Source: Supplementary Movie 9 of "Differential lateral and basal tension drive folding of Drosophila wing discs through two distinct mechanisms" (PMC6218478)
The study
The authors culture wing imaginal discs from Drosophila larvae, film the formation of two neighbouring folds, hinge-hinge (H/H) and hinge-pouch (H/P), and use laser cuts and simulations to ask which mechanical forces act at the apical, lateral and basal cell surfaces.

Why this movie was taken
It belongs to the laser ablation of lateral cell interfaces, where recoil is used as a measure of tension. Utr-GFP (grey) labels F-actin. Left panel: "control", probably cells neighbouring the fold; right panel: "H/P cell", in the H/P fold. Discs lie on their side, so cells are seen in cross section, by the paper's convention apical at the top. A multiphoton laser (800 nm, focal volume about 2 by 0.3 µm) makes the cut, presumably at time 0. The printed clock runs from -150 to 41 s; frames are 10 s apart before the cut and 1 s apart after it. Scale bars are probably 10 µm, as in the matching figure.

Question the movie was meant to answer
What happens at a lateral interface after it is cut, and is it the same or different in the two panels?

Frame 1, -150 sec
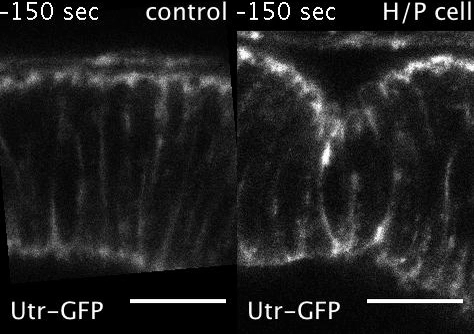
The wing disc proper is a single sheet of tall, tightly packed cells. Each cell has an actin-rich apical cortex, long lateral interfaces shared with its neighbours, and a basal surface resting on extracellular matrix. Myosin pulling on cortical F-actin can put any of these surfaces under tension, and the balance between them sets cell height and shape. If lateral interfaces pull along the apical-basal axis, they should shorten cells and draw the apical surface inward. Cutting one tests this: severed ends should spring apart at a speed set by the tension released and by the drag of surrounding material.

Before any cut, the control cells form a nearly flat sheet about 18 µm tall, if the bars are 10 µm. Utr-GFP reports F-actin concentrated apically, less so basally, and only thinly along the straight lateral interfaces. The thin layer above is probably the peripodial epithelium.

The H/P cells are already folding: their apical surface has sunk between two rounded shoulders, leaving them shorter than their neighbours. F-actin is locally dense on lateral interfaces here, notably just beneath the cleft and near the base, and these interfaces bow around a widened cell body. That fits lateral contraction, but F-actin alone does not measure tension, and a single frame cannot show pulling.

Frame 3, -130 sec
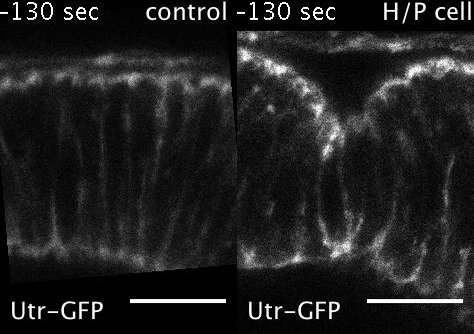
The control sheet is holding steady: over 20 s its cells keep the same height, straight lateral interfaces and F-actin pattern, as expected of a tissue near mechanical balance.

The H/P cells keep their overall fold shape, with no clear deepening or shortening, but their lateral F-actin looks different. The dense patch beneath the cleft dims and becomes more broken up, the patch near the base to its right fades, and a thin interface now runs from just below the cleft almost to the base. Lateral actomyosin often assembles and disassembles within tens of seconds in other epithelia, so this could be real cortical turnover. However, several interfaces come into view or fade together, so a slight shift of the optical section through these curved cells is at least as likely.

The newly continuous interface also suggests that what I called one widened cell body is probably more than one cell profile. Tension remains untested before the cut.

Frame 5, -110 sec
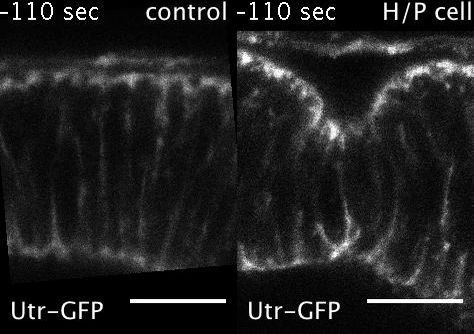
The control sheet remains near mechanical balance, with cell height, lateral interfaces and the apical and basal F-actin bands essentially unchanged.

In the H/P fold, the apical surface opens out at the bottom of the cleft: its narrow, pointed floor becomes about 1 µm broader, with little clear deepening. Below it, the F-actin streak running down from the apical cortex draws back into a compact patch over two steps. The two lateral interfaces that framed a slender cell also diverge in signal. The one on the far side still runs toward the base, while its partner fades at mid-height, leaving a short basal hook.

Cortical actin may be disassembling on one interface while the apical cortex reorganises. But the cleft outline and several interfaces change together, so the optical section sliding across a curved fold is still a strong alternative. Either way, the shoulders do not collapse inward and the cells do not visibly shorten, so this is not a clear contraction pulse.

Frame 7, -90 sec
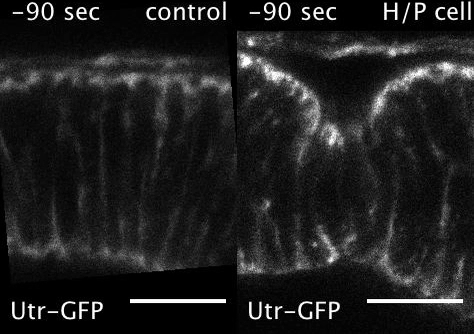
The H/P fold keeps its depth while F-actin is redistributed among its lateral interfaces. The interface that ran from beneath the cleft almost to the base dims within 10 s and is nearly lost at mid-height by 20 s, leaving two short F-actin arms that meet in a V at the basal surface. Over the same steps, F-actin strengthens on an interface descending from the near shoulder, continuous with its apical cortex.

If the central cortex were disassembling, its basal part could survive as a more stable actin pool, which would fit the V staying in place. But one interface fading as another appears, with the shoulder outline becoming rounder, is also what a slightly different section through curved cells would give, and I favour that. The apical floor and base move together by about half a micrometre, so this is drift, not deepening or cell shortening.

The control sheet remains unchanged, again without sign of net contraction.

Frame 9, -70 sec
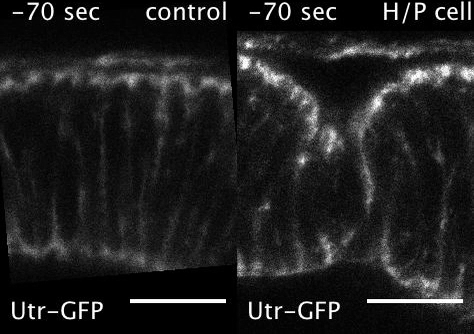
F-actin builds up along one lateral interface of the H/P fold, at the far shoulder, while it declines on the interface below the near shoulder. The far interface is barely visible at first, clearer after 10 s, and by 20 s a strong, bowed line about 7 µm long, continuous with the apical cortex and ending well short of the base. On the near side, the streak shrinks to a spot, and the basal V weakens.

Stepwise brightening in one place fits transient assembly of lateral cortical actin, which could load that interface with tension if myosin joins it. That remains a guess, since Utr-GFP does not report myosin or force. The far shoulder's apical edge also moves about 1 µm inward, narrowing the cleft without clear deepening or cell shortening. Either the shoulder is leaning in, or the section has shifted to where this interface lies in plane; neither is excluded.

The control sheet keeps its height and weak, straight lateral F-actin.

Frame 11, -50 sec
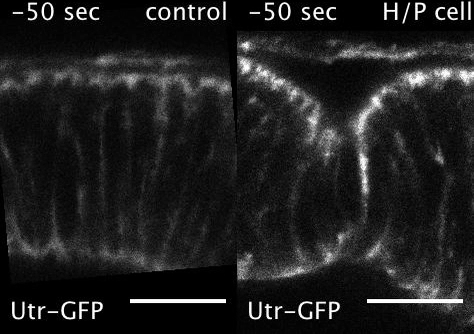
The H/P fold continues to concentrate F-actin on the lateral interface below its far shoulder, and that interface becomes straighter. The bowed line brightens within 10 s; by 20 s it is nearly straight and can be followed about 1 to 2 µm closer to the base, with the strongest signal in its upper half. Actomyosin building up along a slack interface would pull it taut, so the straightening is what rising lateral tension could look like. It is only suggestive: myosin is not labelled.

Elsewhere, F-actin under the near shoulder loses its dense spot as a faint, curved interface appears below it, and the central apical patch dims. On the far side, the long basal F-actin hook breaks into a short patch closer to the fold centre. With so many interfaces changing together, a shifting section still contributes. The cleft keeps its depth and the cells their height, so any added pull has not visibly shortened them.

The control sheet is unchanged.

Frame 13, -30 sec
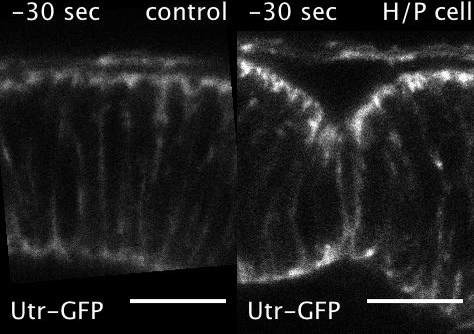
The H/P fold loses its dense lateral F-actin below the far shoulder as that interface moves toward the fold axis, without any visible shortening of its cells. The thick line thins and dims within 10 s, and by 20 s it is a faint interface that continues to the base. A second interface, until now barely visible beneath the cleft, brightens beside it. The space between them at mid-height narrows from about 3 to about 2 µm, and the two converge a few micrometres above the basal surface, outlining what is probably one slender, basally tapered cell that is being squeezed or sectioned closer to its edge.

The F-actin build-up therefore lasted well under a minute, which fits a pulse of cortical assembly and disassembly. But one interface fading while the other brightens could also come from a section sliding through curved cells, so the earlier straightening is weak evidence for rising tension. Cleft depth and cell height hold, which argues against net contraction but leaves a balanced, static tension possible.

The control sheet is unchanged, its lateral interfaces still thin in F-actin.

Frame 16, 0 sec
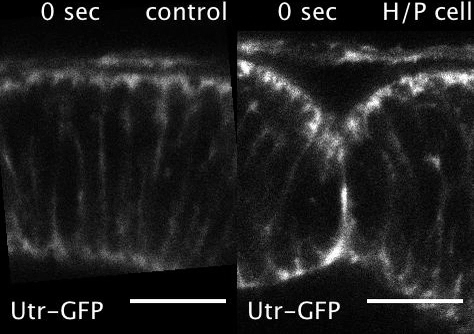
The H/P fold concentrates F-actin on one lateral interface below the cleft just before the cut. The two interfaces that outlined a slender cell go on approaching each other, from about 2 µm apart to little more than 1 µm within 10 s, and then appear as a single line. By 0 s its strongest stretch, about 3 to 4 µm long, lies at mid-height, and its lower part curves into a compact basal F-actin patch.

Renewed cortical assembly could explain the brightening, and an actin-rich strut linking the apical and basal cortex could carry tension. Two cortices brought together would also add their signals. Because the approach has been steady rather than sudden, the cell between them may really be narrowing at this level, but a section sliding steadily to the cell's edge would look the same. The far shoulder also leans inward, narrowing the cleft, while cell height holds.

Neither panel shows a gap or retracting ends, so this is still the pre-cut state. The control sheet is unchanged, its interfaces thin and straight: the baseline for comparing recoil.

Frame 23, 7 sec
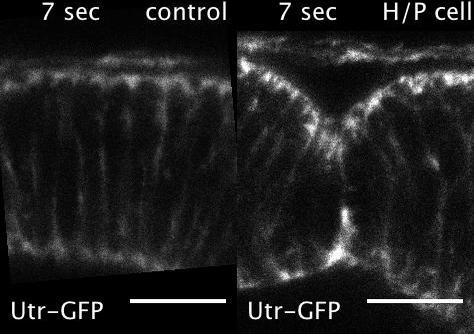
The laser has severed one lateral interface in each tissue, and the basal part of the H/P interface springs back much faster than that of the control, so the fold's interface carried the greater pull if drag is similar. Both interfaces are still continuous up to the cut, which is marked at 4 s on the printed clock; a gap is open in both by 5 s. The dense H/P stretch had already crept about 0.7 µm toward the base before the cut, which is not recoil.

In the first second after the cut the basal H/P end lies about 0.8 µm nearer the base, partly because F-actin at the cut itself is destroyed. It then retreats at about 0.3 µm/s, with its foot nearly in place, as expected of a tensed cortex anchored basally. A fixed bleached spot would not keep growing this way. The faint apical remnant also shortens by almost 1 µm toward the cleft and dims, so tension may be released on that side too, although fading alone could look similar.

The cut control interface loses most of its F-actin over about 2 µm, but its basal end shifts only about 0.1 µm over the next 2 s. The H/P cleft keeps its depth.

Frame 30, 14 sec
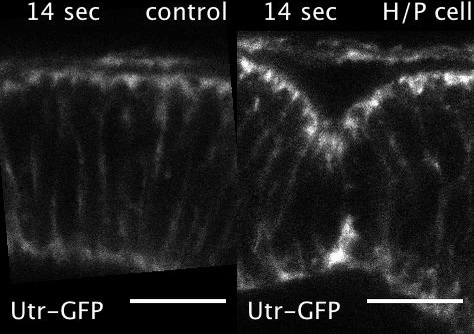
The severed H/P interface keeps recoiling but decelerates: its basal end retreats about another 1 µm over 7 s, slowing from roughly 0.2 to 0.1 µm/s. Fast early retraction that decays is how a stretched viscoelastic cortex behaves when released, with drag and residual elasticity bringing it to rest.

The stub's tip becomes blunter and its shaft brighter as it shortens from about 5.1 to 4.4 µm, so F-actin is probably being packed into a shorter cortex. The basal surface at its foot is sinking locally, by about 0.5 µm since the cut, while the flanking base and the shoulders stay still. The intact interface had therefore probably been holding this part of the base inward. Above the gap, the thin apical remnant fades away up to the F-actin beneath the cleft. A long, straight interface becomes visible on the near side of the fold, from tissue rearrangement or a shifted section.

The control also recoils, slowly: the basal edge of its gap moves about 0.6 µm toward the base at just under 0.1 µm/s, more than neighbouring interfaces do, so it too carried some tension. Its gap is still open. The H/P cleft persists, so this one interface is not essential for holding the fold over seconds.

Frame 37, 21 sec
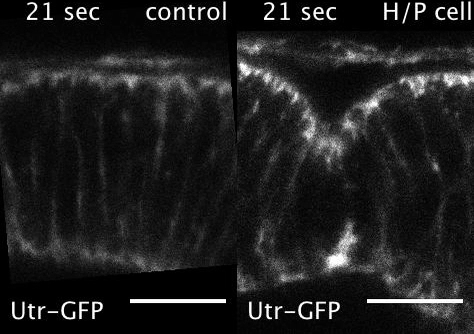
The severed H/P interface has almost come to rest. The end of its basal stub moves about another 0.6 µm toward the base, but most of that is its F-actin-rich foot sinking the same way, so the stub shortens only slightly, from about 4.4 to 4.1 µm, and its length is steady by about 18 s. Residual elasticity and anchorage at the base probably now balance whatever contraction remains. Its shaft still brightens a little, as further packing of F-actin would give.

The H/P gap stays nearly empty of F-actin, with neither regrowth from the stub nor an actin-rich wound ring. In the Drosophila cell wound model, ring assembly takes about 30 s (PMC9497110), so it may be too early for visible repair. The interfaces on either side become easier to follow but do not clearly close in; focus drift could explain this. The cleft keeps its depth, probably because neighbouring interfaces and other surfaces still hold it.

The control's basal edge creeps on, about 1 µm nearer the base since the gap opened. Its gap also begins to fill, with F-actin signal rising from about half to about two-thirds of the pre-cut level. Cortical regrowth or exchange of bleached actin could do this, as could an uncut part of the same interface sliding into the section.

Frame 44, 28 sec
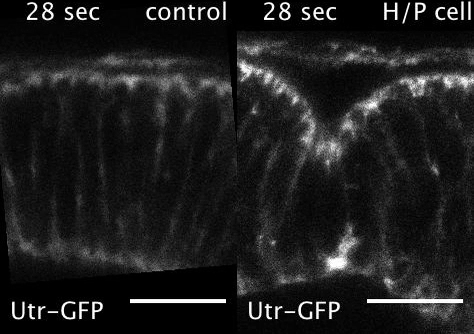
The severed H/P interface stays in its relaxed state: its basal stub keeps the same length of about 4.1 µm, and tip and F-actin-rich foot shift together by about 0.3 µm. The shoulders and flanking base now move the same way, so this is largely drift of the whole tissue, and recoil is over.

In the gap, a very faint F-actin thread intermittently comes into view above the stub tip, reaching toward the F-actin below the cleft. It may be a thin cortex still lining the membrane between the two cells, in which case the laser cut the dense contractile actin without fully opening the interface. Early actin return or recovery from bleaching could also explain it, but the thread is near the noise level, and no dense repair structure forms. A short faint bar across the cut line stays fixed from the first second after the cut, so it is probably laser damage rather than repair.

The cleft neither opens nor clearly deepens, so the remaining interfaces and surfaces still hold the fold.

The control's basal edge moves by only a few tenths of a micrometre more, and the F-actin in its gap holds at about two-thirds of the pre-cut level, so its recoil is nearly finished as well.

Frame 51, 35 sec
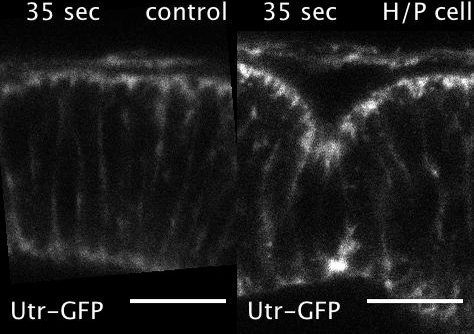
The severed H/P interface stays at rest, and no repair is under way that Utr-GFP can show. The basal stub keeps its length to within measurement error; its F-actin-rich foot and the cleft floor sink together by about 0.2 µm, which is drift of the tissue rather than recoil. The stub's shaft dims a little, perhaps from slow actin turnover as the compacted cortex loosens, but bleaching or a small focus change would look the same.

The faint thread above the stub does not clearly strengthen and is barely detectable by the end, so it gives little support for early actin return. A residual thin cortex, or noise, remains possible. On the far side of the gap, a flanking interface sharpens into a thin line reaching the base without moving toward the cut, so it is probably coming into focus rather than being newly built. The cleft holds its depth.

The control interface behaves differently: the F-actin in its gap rises from about two-thirds to nearly nine-tenths of its pre-cut level, and the line again looks almost continuous, while its basal edge hardly moves. Rebuilding of the cortex would explain this, but so would exchange of bleached actin or an uncut stretch sliding into the section.

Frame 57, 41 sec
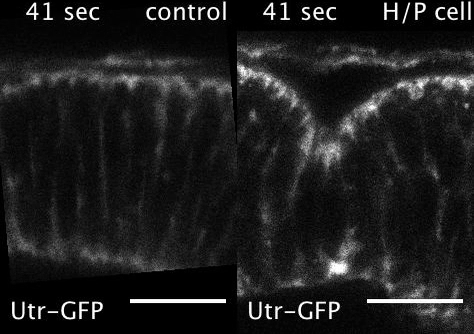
The severed H/P interface ends the movie relaxed and unrepaired. Its basal stub neither shortens further nor regrows, although F-actin along its shaft dims relative to the foot, which could be slow actin turnover or a small focus change. The foot, the cleft floor and the shoulders all shift slightly the same way, so the tissue is drifting as a whole, which supports reading this late sinking of the stub as drift rather than recoil.

The H/P gap remains almost free of F-actin, and the faint thread does not develop into a new cortex. The cleft holds its shape, so losing one lateral interface does not undo the fold within 37 s of the cut, probably because intact neighbours share the load.

The control interface ends as one continuous line, with F-actin in its former gap at or above the pre-cut level. A cut that opened only a narrow, slowly widening gap may be easier to bridge than one whose end has pulled far away, but recovery from bleaching or a shifted section could also restore the line. The contrast in recoil fits higher lateral tension in the H/P fold, but this is one cut per tissue, and the interfaces also differ greatly in F-actin and perhaps in drag.

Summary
The wing disc is a sheet of tall cells with F-actin in their apical, lateral and basal cortex. Before the cut, the control cells stayed about 18 µm tall, with thin, mostly straight lateral F-actin. The H/P cells, about 14 µm tall beneath the cleft, showed dense F-actin appearing and fading on different lateral interfaces, by cortical turnover, a shifting section, or both, without clear net shortening. From about -70 s two interfaces steadily approached each other, and by -10 s they formed a single dense line from the cleft to a basal patch. The cut is marked at 4 s in both panels, and gaps are open by 5 s. The H/P basal end retreated fastest at first, then at about 0.3 µm/s to 7 s, and slowed until its stub reached a steady 4.1 µm at about 18 s. The base at its foot sank about 0.5 µm by 14 s while the flanks stayed still. The H/P gap did not refill. The control's basal end crept about 1 µm by 21 s, at under 0.1 µm/s, and its gap refilled with F-actin by about 35 to 41 s. The cleft persisted.

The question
A cut lateral interface opens a gap and its basal end recoils in both tissues, but to different degrees. In the H/P fold the end springs toward the base, decelerates and stops: 4 s shows the intact line with the cut mark, 5 to 7 s the fast recoil, 8 to 18 s the slowing, and 21 to 41 s the relaxed stub and lasting gap. Between 5 and 21 s it retreats about 2.2 µm, against about 1 µm in the control; the contrast is largest just after the cut, when the control end moves only about 0.1 µm in 2 s. Both interfaces therefore probably carried apical-basal tension, higher in the fold if drag is similar. The first-second displacement is partly F-actin destroyed by the laser, the control line is faint, and there is one cut per tissue, so the ratio of tensions is not established. In leg discs, cutting an apical-basal myosin cable in dying cells likewise gave strong recoil, and control lateral cuts weak or none (PMC6658619).

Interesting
First, lateral F-actin in the H/P fold changes within 10 to 20 s while the control is steady. This could be pulsed cortical assembly generating tension intermittently. A companion recording of uncut H/P cells (Supplementary Movie 6) shows lateral F-actin streaks forming and shifting toward the base over about 100 s, which supports it. Confidence is moderate, because a shifting section could mimic it here. Fast volumetric imaging of Utr-GFP with tagged myosin, with and without Rho kinase inhibition, would test it.

Second, the control gap refills with F-actin and the H/P gap does not. A short gap may be easier to rebuild, or the H/P cut may have separated the cortices more completely. I am confident of the difference in signal, but not of repair, since exchange of bleached actin or an uncut stretch entering the section could restore the line. A membrane marker, imaging of several planes, and low-power bleaching without cutting would test it.

Third, the base under the H/P cut sinks about 0.5 µm within 10 s while the flanks stay still, and its inward point becomes a smoother arch. Lateral tension may tent the base. Confidence is moderate up to 17 s and low later, when the whole tissue drifts; labelled matrix and repeated cuts, with sham-irradiated folds, would test it.

